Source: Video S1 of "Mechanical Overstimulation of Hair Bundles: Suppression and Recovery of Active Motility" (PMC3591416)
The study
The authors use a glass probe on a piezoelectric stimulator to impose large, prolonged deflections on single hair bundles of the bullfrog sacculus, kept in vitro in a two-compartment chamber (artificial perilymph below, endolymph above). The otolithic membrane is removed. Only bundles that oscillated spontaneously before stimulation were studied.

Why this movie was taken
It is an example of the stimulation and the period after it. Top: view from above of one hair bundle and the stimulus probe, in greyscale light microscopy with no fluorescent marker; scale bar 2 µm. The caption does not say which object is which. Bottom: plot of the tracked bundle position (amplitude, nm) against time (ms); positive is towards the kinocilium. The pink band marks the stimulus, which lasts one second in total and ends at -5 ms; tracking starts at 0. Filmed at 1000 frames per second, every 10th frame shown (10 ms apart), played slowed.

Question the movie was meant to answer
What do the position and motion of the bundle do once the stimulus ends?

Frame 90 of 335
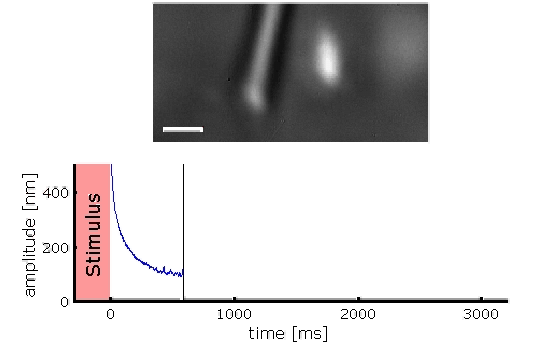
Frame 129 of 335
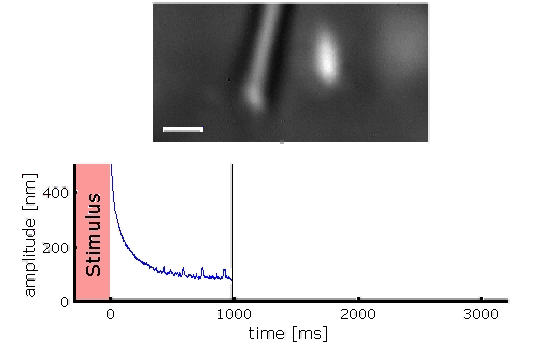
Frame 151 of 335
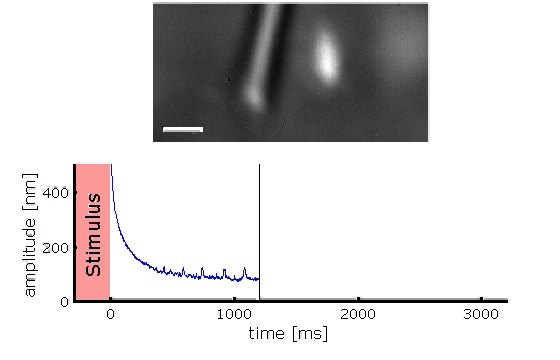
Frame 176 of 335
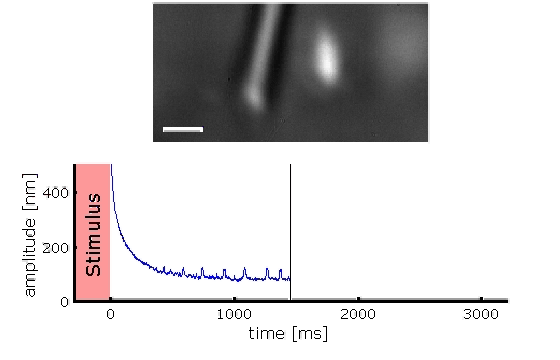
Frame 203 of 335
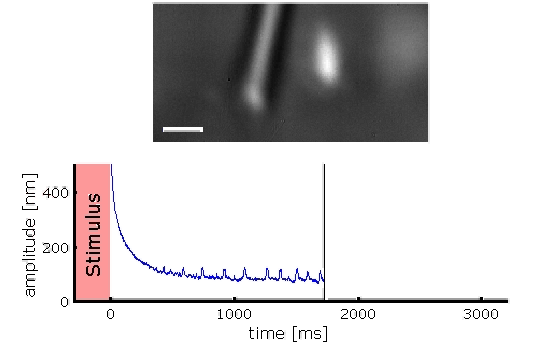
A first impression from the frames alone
Oscillation is restored on a displaced baseline, so activity and position recover separately. Seen: jumps continue from about 590 ms to the end while the lower position goes only from about 100 nm to 60-65 nm, drifting about 15-20 nm in the last 2 s. Inference: the gating and motor machinery returns to a working tension while another element keeps a longer memory of the deflection. Candidates are rootlets, lateral links, the cuticular plate or motors parked at a new site. The definition of zero is not given and apparatus drift is possible, so the offset's absolute size is uncertain.

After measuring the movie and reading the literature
Twitching returns before the bundle finishes drifting back
After a one-second push, one frog hair-cell bundle began to twitch again when about 86-90% of its return was done and twitched while it crept the last few tens of nanometres; the authors already show this in many cells, and part of the late creep may be apparatus drift.

Three tests that the strong reading needs cannot be run here: a pre-stimulus position, a clean fixed landmark, and a block of tip links or channels. With one bundle and one stimulus, the movie cannot show that activity and position recover independently, or which structure is slow.

What is seen is real. After a hard one-second push the bundle stops twitching and sits displaced. Retracking the images matches the plotted curve (r = 0.95). Small jumps begin near 430 ms, when 86% of the return is done. Three of 22 plotted jumps come before the paper's steady-state criterion is met, but only 1 of 17 full-size ones (images: 8 of 25 and 3 of 17). Mean jump size rises from 21-30 nm before 1 s to 40-42 nm after. So activity starts before position is restored, yet it is not fully restored early; the two progress together through the first second.

The simplest account, inferred, is the authors' own: two relaxation components, with the oscillation threshold crossed before the slower one is done. Their Fig 1 marks onset before steady state, and Fig 6 plots the offset remaining at first oscillation under a title saying that offset does not determine dynamic state. Figs 7, 8 and S2 support that. A later paper, with pre-stimulus baselines, describes return of oscillation under efferent drive as apparently decoupled from position recovery. The finding is not new.

'Displaced baseline' also depends on a zero that the movie does not define; the paper refers offset to the end of the record.

One thing the paper does not discuss is that the withdrawn probe is not still. It creeps about 190 nm, and at 14 nm/s after 1 s; piezo creep is my inference. It is not attached to the bundle and does not bias the fit. But after 1 s the open and closed positions drift together at about 8 nm/s, and background features move the same way. The left background shifts 4-28 nm up to 1 s, while the bundle shifts 25-304 nm. If that background is a fair landmark, field drift is a minor part, about 8-17%, of the early decay. It could be a larger share of the final 15-20 nm. The right-hand blob shifts more, up to 94 nm, and follows the jumps for reasons I could not resolve, so this control is incomplete.

Verdict: observation confirmed in one bundle, interpretation partly supported, already in the source paper, low interest.

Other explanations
1. Field or apparatus drift adds to the baseline fall: about 0.5 that it contributes after 1 s, about 0.2 that it makes most of the post-1 s drift. FOR: open and closed positions translate together; probe, blob and left background all move the same way. AGAINST: the left background moves only about 8-17% of the bundle displacement up to 1 s and it is nearly featureless; the probe is on its own piezo, and the bundle/probe ratio falls from 1.8 before 600 ms to 0.53 after 1 s. The blob is ambiguous: it moves 10.8 nm with the 39 nm jumps, yet a synthetic bundle-only shift moves it 0, and after subtracting that 28% share up to 47 nm remains at 100-200 ms. Real field motion, a coupled neighbour and video compression are not separated.
2. Optical contamination of the fit by the probe: about 0.03. A 30 nm synthetic probe shift changes the bundle fit by -0.14 nm. Against dismissal: the right-flank estimates of late drift disagree with each other, about 10 to 36 nm by threshold.
3. Probe still attached: about 0.03. Bundle jumps leave it unmoved, -0.2 +/- 0.3 nm; paper excludes adhesion.
4. A separate long-memory structure (rootlet, lateral links, cuticular plate): about 0.1; untested.
5. The natural oscillation already sat at this plot level: cannot tell.

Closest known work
PMC3591416 (opened, source): same observation and largely the same argument, Xq in 17 cells, Tq in 20. Differs: does not report the probe's own creep.
PMC9275149 (opened in passages), nearest other paper: bullfrog sacculus, same overstimulation, with pre-stimulus baseline and 20 s of recovery. It states that under efferent drive return to oscillation 'appears to be decoupled from the slow recovery of steady state position', with immediate oscillation in 19 of 46 cells; jump amplitude also recovers gradually (13 bundles). Differs: efferent stimulation and 5-40 s deflections.
PMC7720144 and PMC8427531: search abstracts only, not opened; tip-link recovery, and viscoelastic-like mechanisms under fluid jet.
Left as new: nothing about the biology; only the measurement that the withdrawn probe creeps in this one movie.

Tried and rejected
Open state drifting less than closed: suggested with small events included, gone with full jumps only. Right-hand blob as a fixed landmark: rejected, moves with jumps. Left background as a landmark: recovers applied shifts but over-reads them by 12-30%, and its late slope is inconsistent between halves. Probe as the cause of a tracking artefact: rejected. Blob motion as a fixed fraction of bundle motion: fails at 60-200 ms. Interval shortening: rho -0.37, p 0.11. Camera speck: shows frame stability only.

